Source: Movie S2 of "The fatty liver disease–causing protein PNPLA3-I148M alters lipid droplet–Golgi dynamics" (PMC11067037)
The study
The authors use CRISPR to edit the native PNPLA3 gene in Hep3B human hepatoma cells so that both copies encode the I148M variant, a known genetic risk factor for fatty liver disease, and compare these cells with Hep3B cells carrying wild-type PNPLA3.

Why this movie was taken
It is one of four matched time courses (wild-type or I148M, each untreated or given oleic acid). This one shows untreated I148M cells, without added oleic acid. Imaging is live and label-free on a Nanolive 3D Cell Explorer holotomographic microscope, at 37 °C and 5% CO2. There is no dye: grey level reflects refractive index, and lipid droplets are identified by their high refractive index. Single panel, 3 × 3 grid scan, field about 275 × 275 µm. One image every 3 min for 24 h, starting about 1 h after the medium change; 480 frames, printed clock 0.00 to 23.95 h. Scale bar 30 µm.

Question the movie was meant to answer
What is the lipid droplet content of untreated I148M cells, and does it change over a day?

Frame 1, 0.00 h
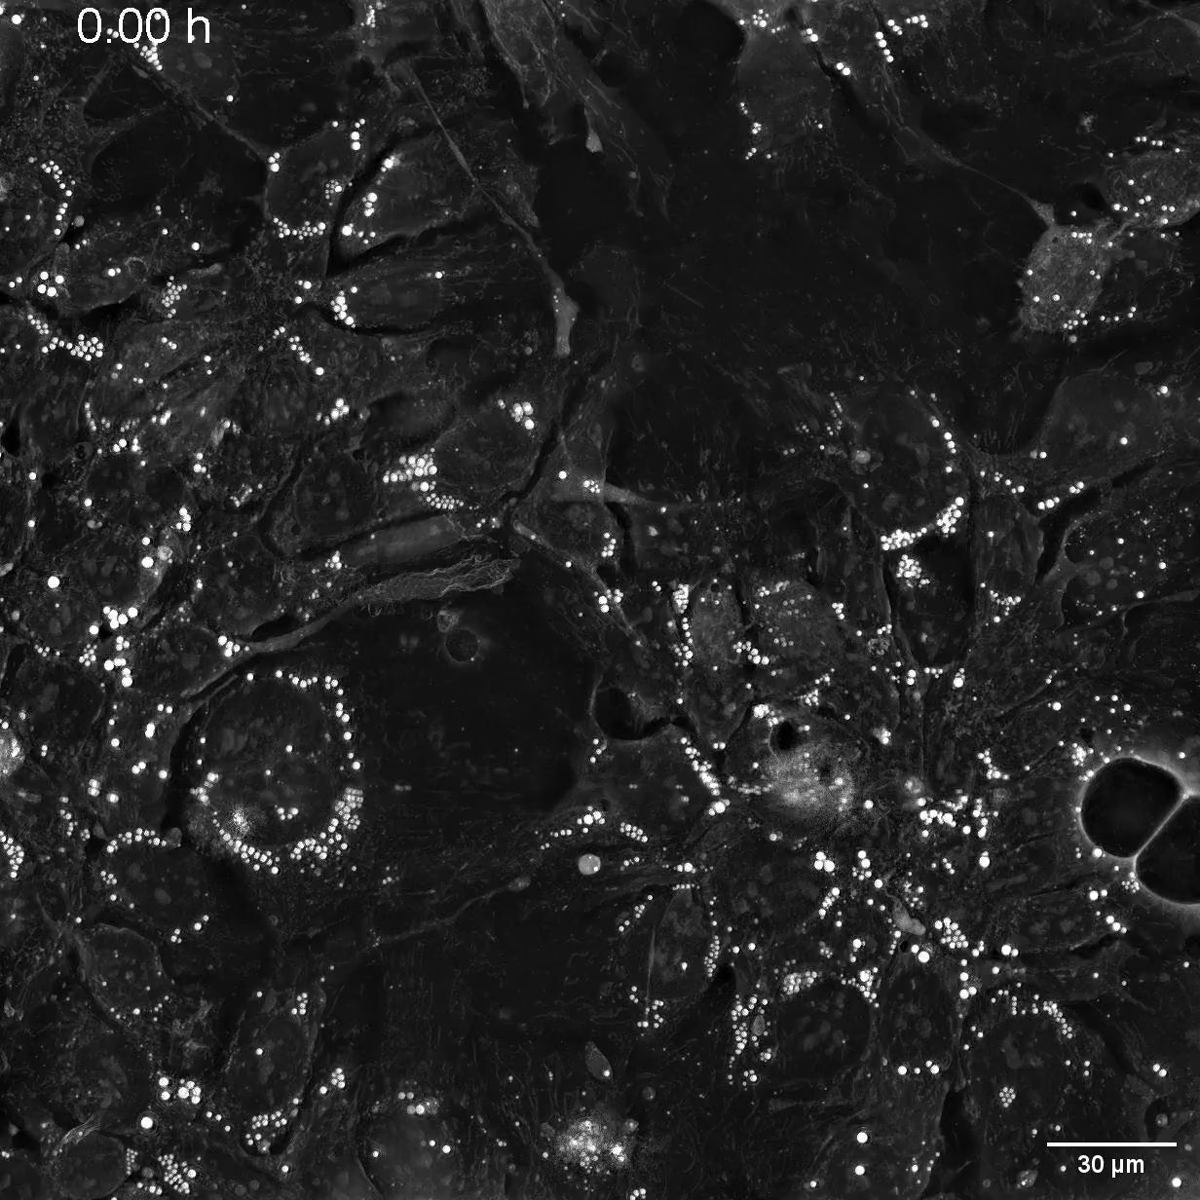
The system is a patchy sheet of Hep3B hepatoma cells whose two PNPLA3 copies both encode I148M. Hepatocyte-like cells build triglyceride at the ER and bud it off as lipid droplets, which lipolysis and lipophagy later consume; droplet content reflects the balance. PNPLA3 sits on the droplet surface. In other work, I148M weakens its lipase activity, and the protein resists degradation, accumulates on droplets and is thought to sequester ABHD5, the co-activator of the lipase ATGL. With no oleic acid added, any lipid must come from existing stores, the medium or the cells' own synthesis, so the movie tests the baseline and whether it drifts over a day.

The cells already hold substantial stores: nearly every one carries dense, high-index droplets, mostly about 1–2.5 µm across. The droplets remain separate, packed in clusters or strung along probable nuclear borders; in one large cell they ring a broad, round area, possibly an enlarged nucleus with nucleolus-like bodies inside. Load varies from cell to cell. Fine threads in the spread cytoplasm are probably mitochondria. The two big low-index compartments at one edge are watery vacuoles or lumens, not fat. One frame cannot separate making from burning, nor attribute this load to I148M without the wild-type movie.

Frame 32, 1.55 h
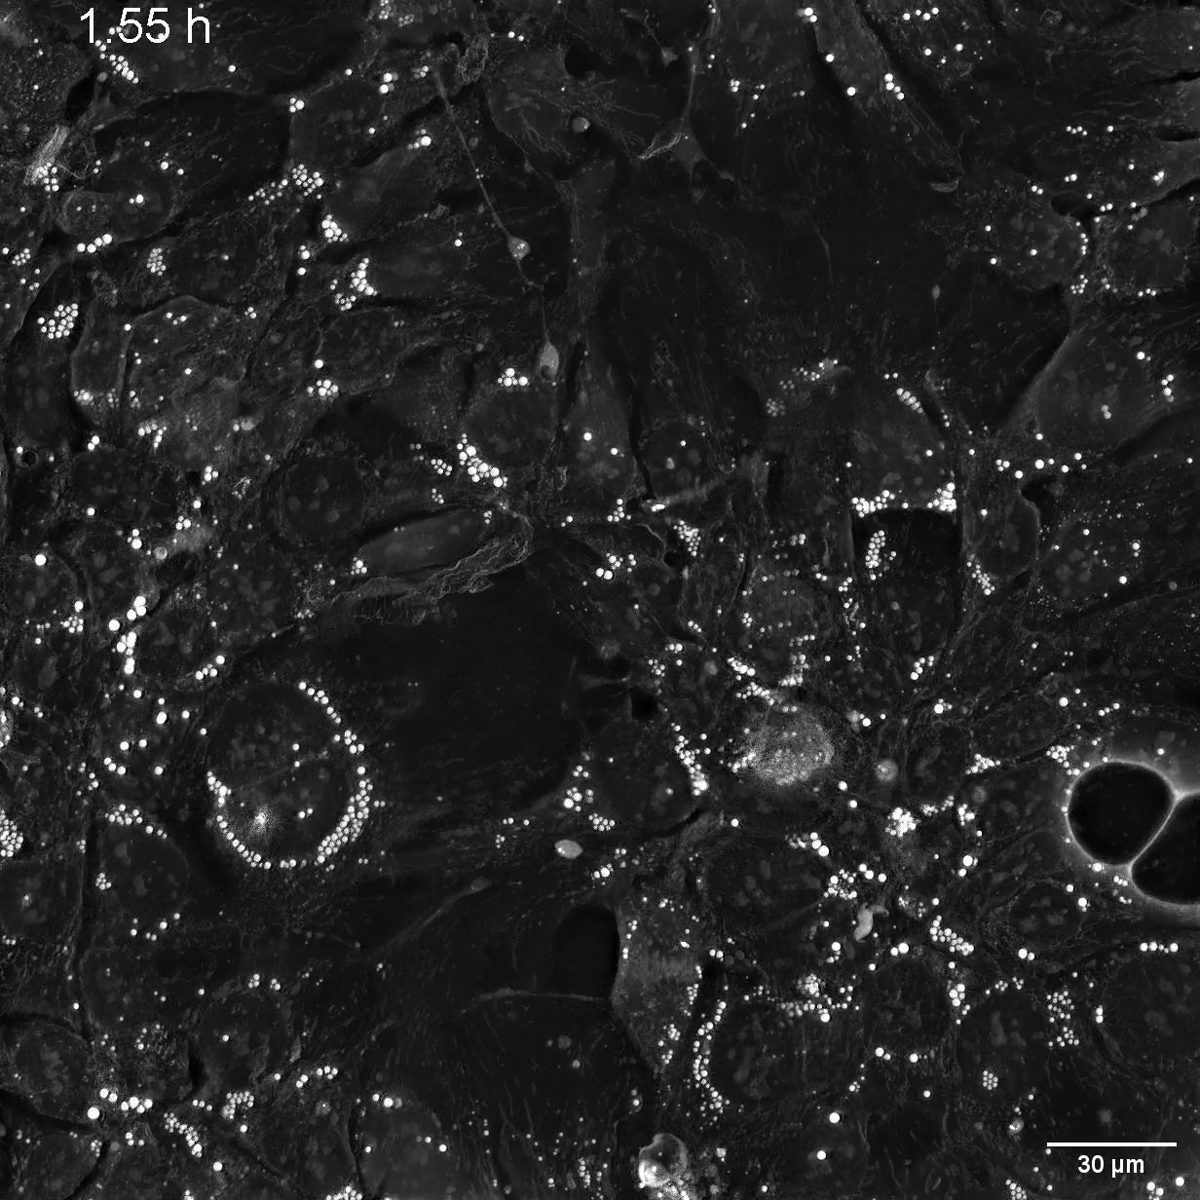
The I148M cells hold their fat roughly steady while one of them enters mitosis. A flat cell below the central gap shows a dense central band, probably its metaphase plate, by about 1.3 h. Only afterwards does it draw in and thicken, opening a gap beside it, so its chromosomes seem to align before its adhesions let go. It is uncleaved at 1.55 h.

Droplets remain plentiful and separate, with no obvious shift in size, so synthesis and breakdown are close to balance or too slow to show in 1.5 h. Clusters do reshape, probably by passive carriage plus some microtubule-based transport. In the large cell the droplet arc persists around a clear area that a curved boundary now divides in two, which suggests a binucleate cell. A granular body with one bright patch lies over or inside it.

Beside the bare area a compact, thick cell flattens within the first hour, lowering its index as its mass thins out. The granular central cell loses its small watery vacuole, but the paired large compartments persist. Because spreading and thickening change projected area, droplet density alone would be a poor measure of content.

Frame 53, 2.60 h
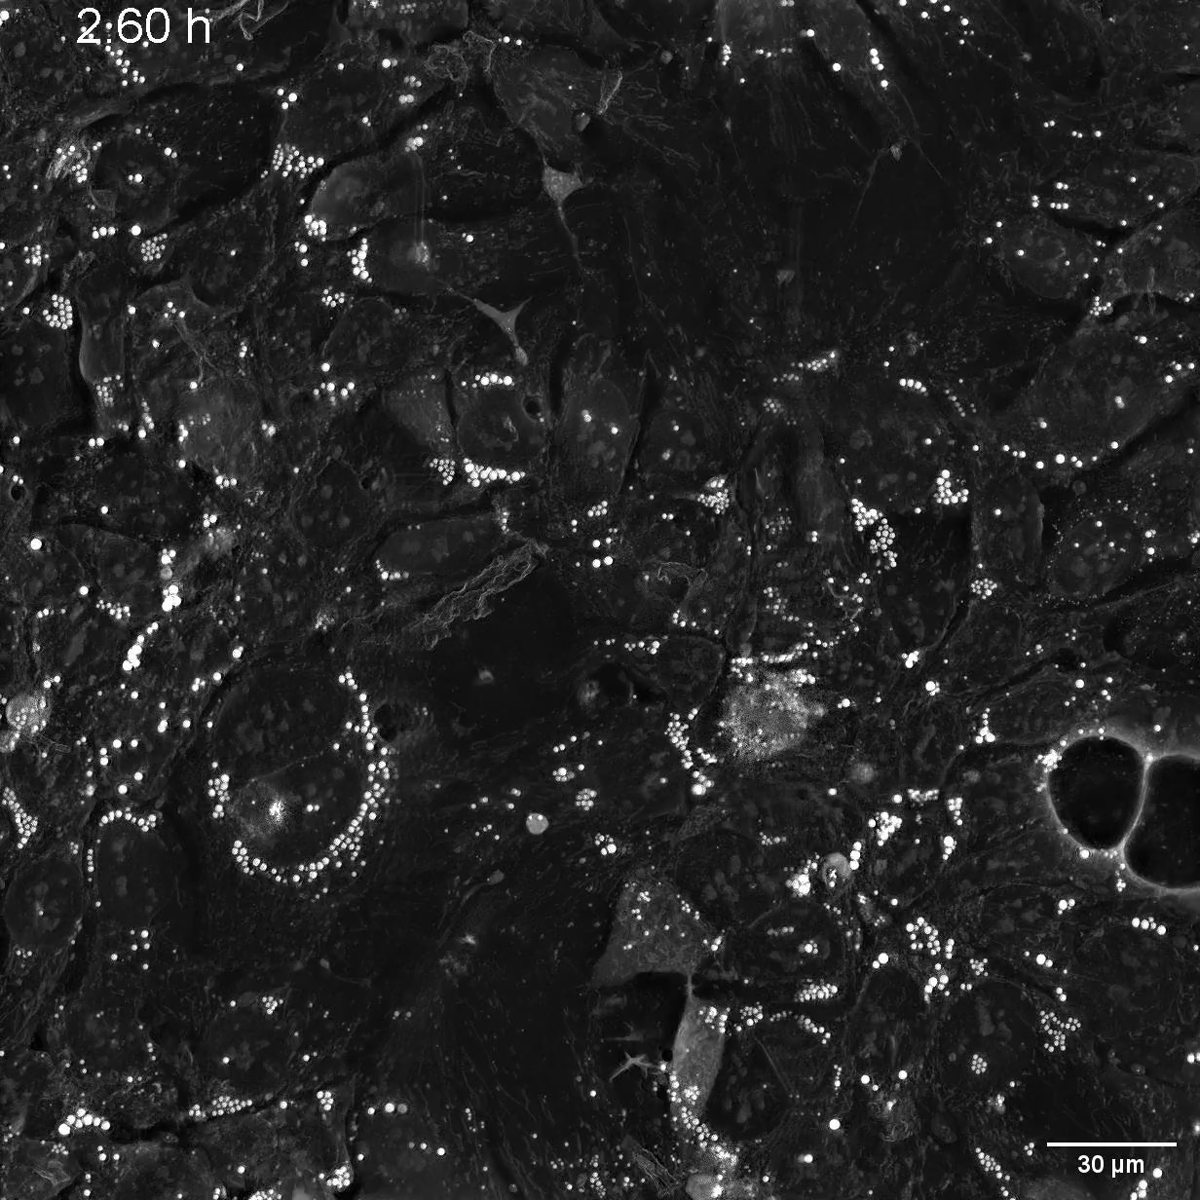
The I148M cells divide while carrying their fat. The cell beside the gap keeps its probable metaphase plate while it rounds, and is compact and high in index by about 2.1 h. By 2.25 h it has lengthened with two bands lying apart, as expected in anaphase, and by 2.4 h it has been cleaved into two daughters. The plate therefore lasted about 0.9 h. By 2.6 h the daughters are flattening at angular edges, still joined by a thin strand, probably the intercellular bridge left by the actomyosin ring.

Both daughters carry some droplets, so division shares out existing stores. The dense row beside the lower one already bordered the neighbouring nucleus before division and belongs at least partly to that neighbour, so it cannot be read as an unequal share.

Elsewhere, droplets stay plentiful, separate and similar in size, and the arc in the large cell persists with small rearrangements. Neighbours spread further into the central gap. Net lipid content shows no clear change, but growth in cell number could dilute the store per cell unless synthesis keeps pace.

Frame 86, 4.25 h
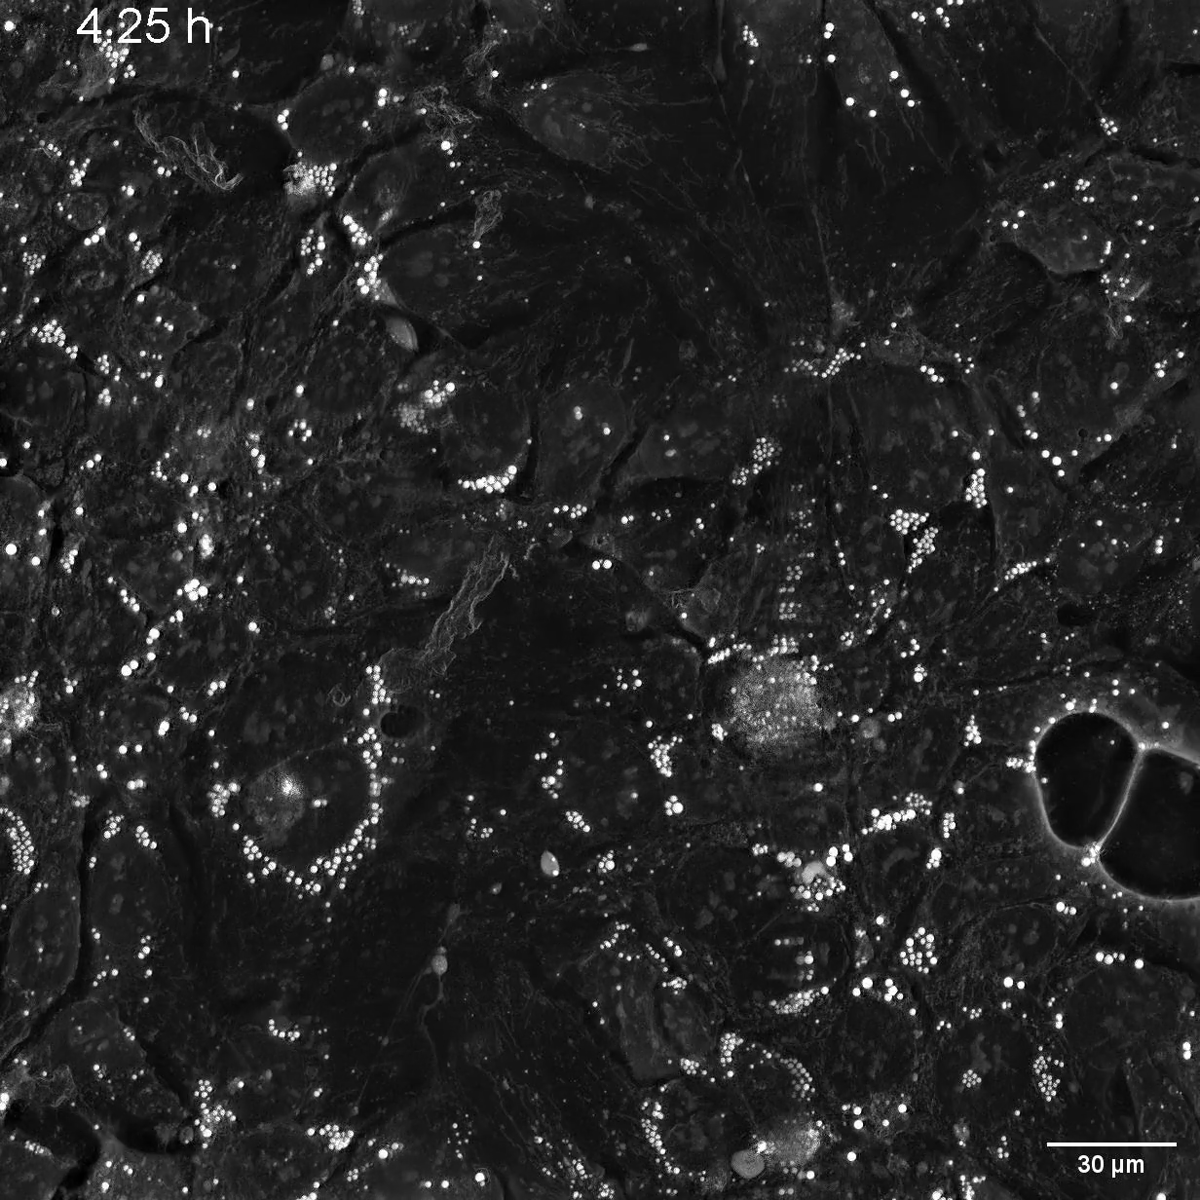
The two daughters leave mitosis and rejoin the sheet. The upper one stays compact and thick until about 3.4 h, then spreads quickly. The lower one narrows and slides up toward its sister from about 3.7 h. By 4.25 h both are flat, their index has fallen close to that of their neighbours, and the gap beside them has largely closed. This fits renewed matrix adhesion and actin-driven spreading after division. As the lower daughter moves away, it leaves behind the dense droplet rows it had lain against. These rows still edge the neighbour's nucleus, so most of that fat was the neighbour's and was not inherited; the daughters keep only small groups of droplets.

Elsewhere the I148M cells keep plentiful, separate droplets of similar size. The arc in the large cell persists, while droplets near the granular cell draw into a line, probably carried along as cell borders shift. The regularly spaced ladders of spots there may be reconstruction repeats, so I would not count them as new droplets. Lipid content shows no clear trend, although synthesis and breakdown could still be turning over in balance.

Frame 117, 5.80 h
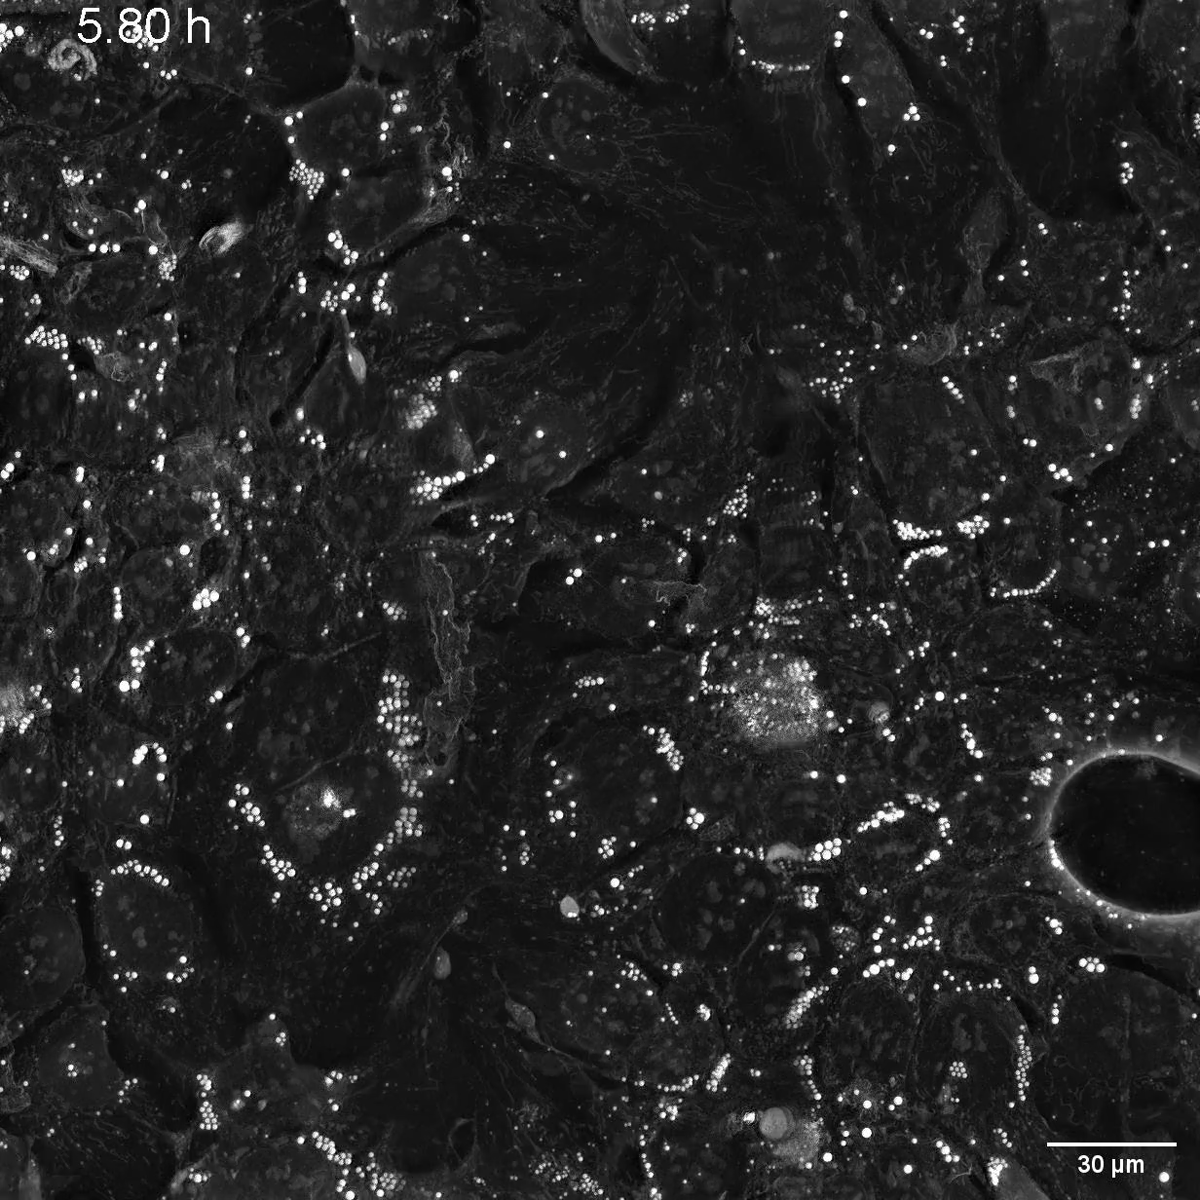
The I148M cells lose one of their paired watery compartments while their fat shows no clear gain or loss. The smaller compartment collapses within about 6 min, between 5.3 and 5.4 h. The wall between the two does not break visibly: it persists as the smooth border of the surviving compartment, which bulges into the vacated space over the next 20 min. Dark clefts open between the adjoining cells at the same moment. This fits a sudden leak, perhaps into the intercellular space, followed by relaxation of the partition under the other compartment's pressure; some fluid passing through a small opening to the sibling is also possible. So fast a change, after hours of stability, points to a rupture, not slow fluid transport.

The small vacuole beside the droplet arc shrinks and is gone by about 5 h. The arc next to it then widens from roughly a single file to several rows. Droplets probably move into the freed cytoplasm or come up from other depths; the dimmer, evenly spaced rows may partly be reconstruction repeats, so I would not read this as new lipid. Elsewhere droplets regroup along cell and probable nuclear borders, still separate and similar in size.

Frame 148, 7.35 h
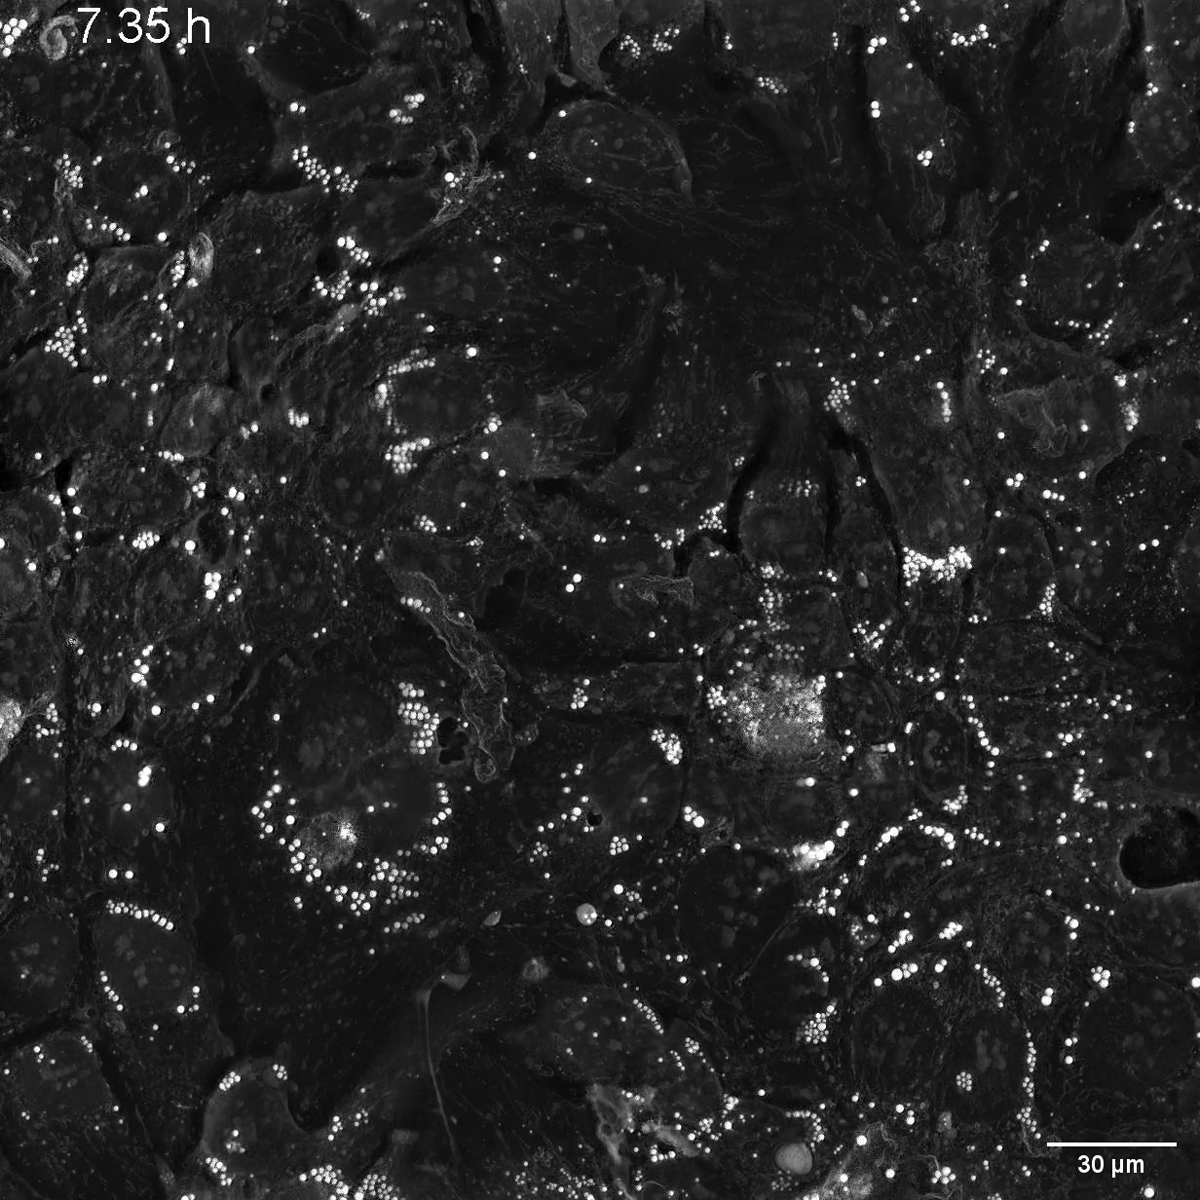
The I148M cells empty or close off their large watery cavity, while their fat store shows no clear gain or loss. The cavity stays wide, about 840 µm² in view, until about 6.3 h, although its border is already notched by 6.15 h, probably pushed in by a neighbour, and then flattens. From about 6.5 h it shrinks steadily, halving by roughly 6.8 h. By 7.35 h only a small remnant is visible and droplet-bearing cytoplasm occupies most of the site. This fits leakage releasing tension, followed by neighbours spreading inward, though part of it may have moved out of view.

A new lobed watery compartment appears beside the droplet arc by about 6.3 h, near where the earlier vacuole vanished, so fluid spaces here form as well as empty. The arc meanwhile separates into a compact upper cluster and a curved lower row, around two rounded areas still divided by a thin boundary. Clefts open around a central cell, probably as it contracts or loses contact with neighbours, and droplets next to it pack tightly. These are displacements of droplets still separate and similar in size, not evidence of new synthesis.

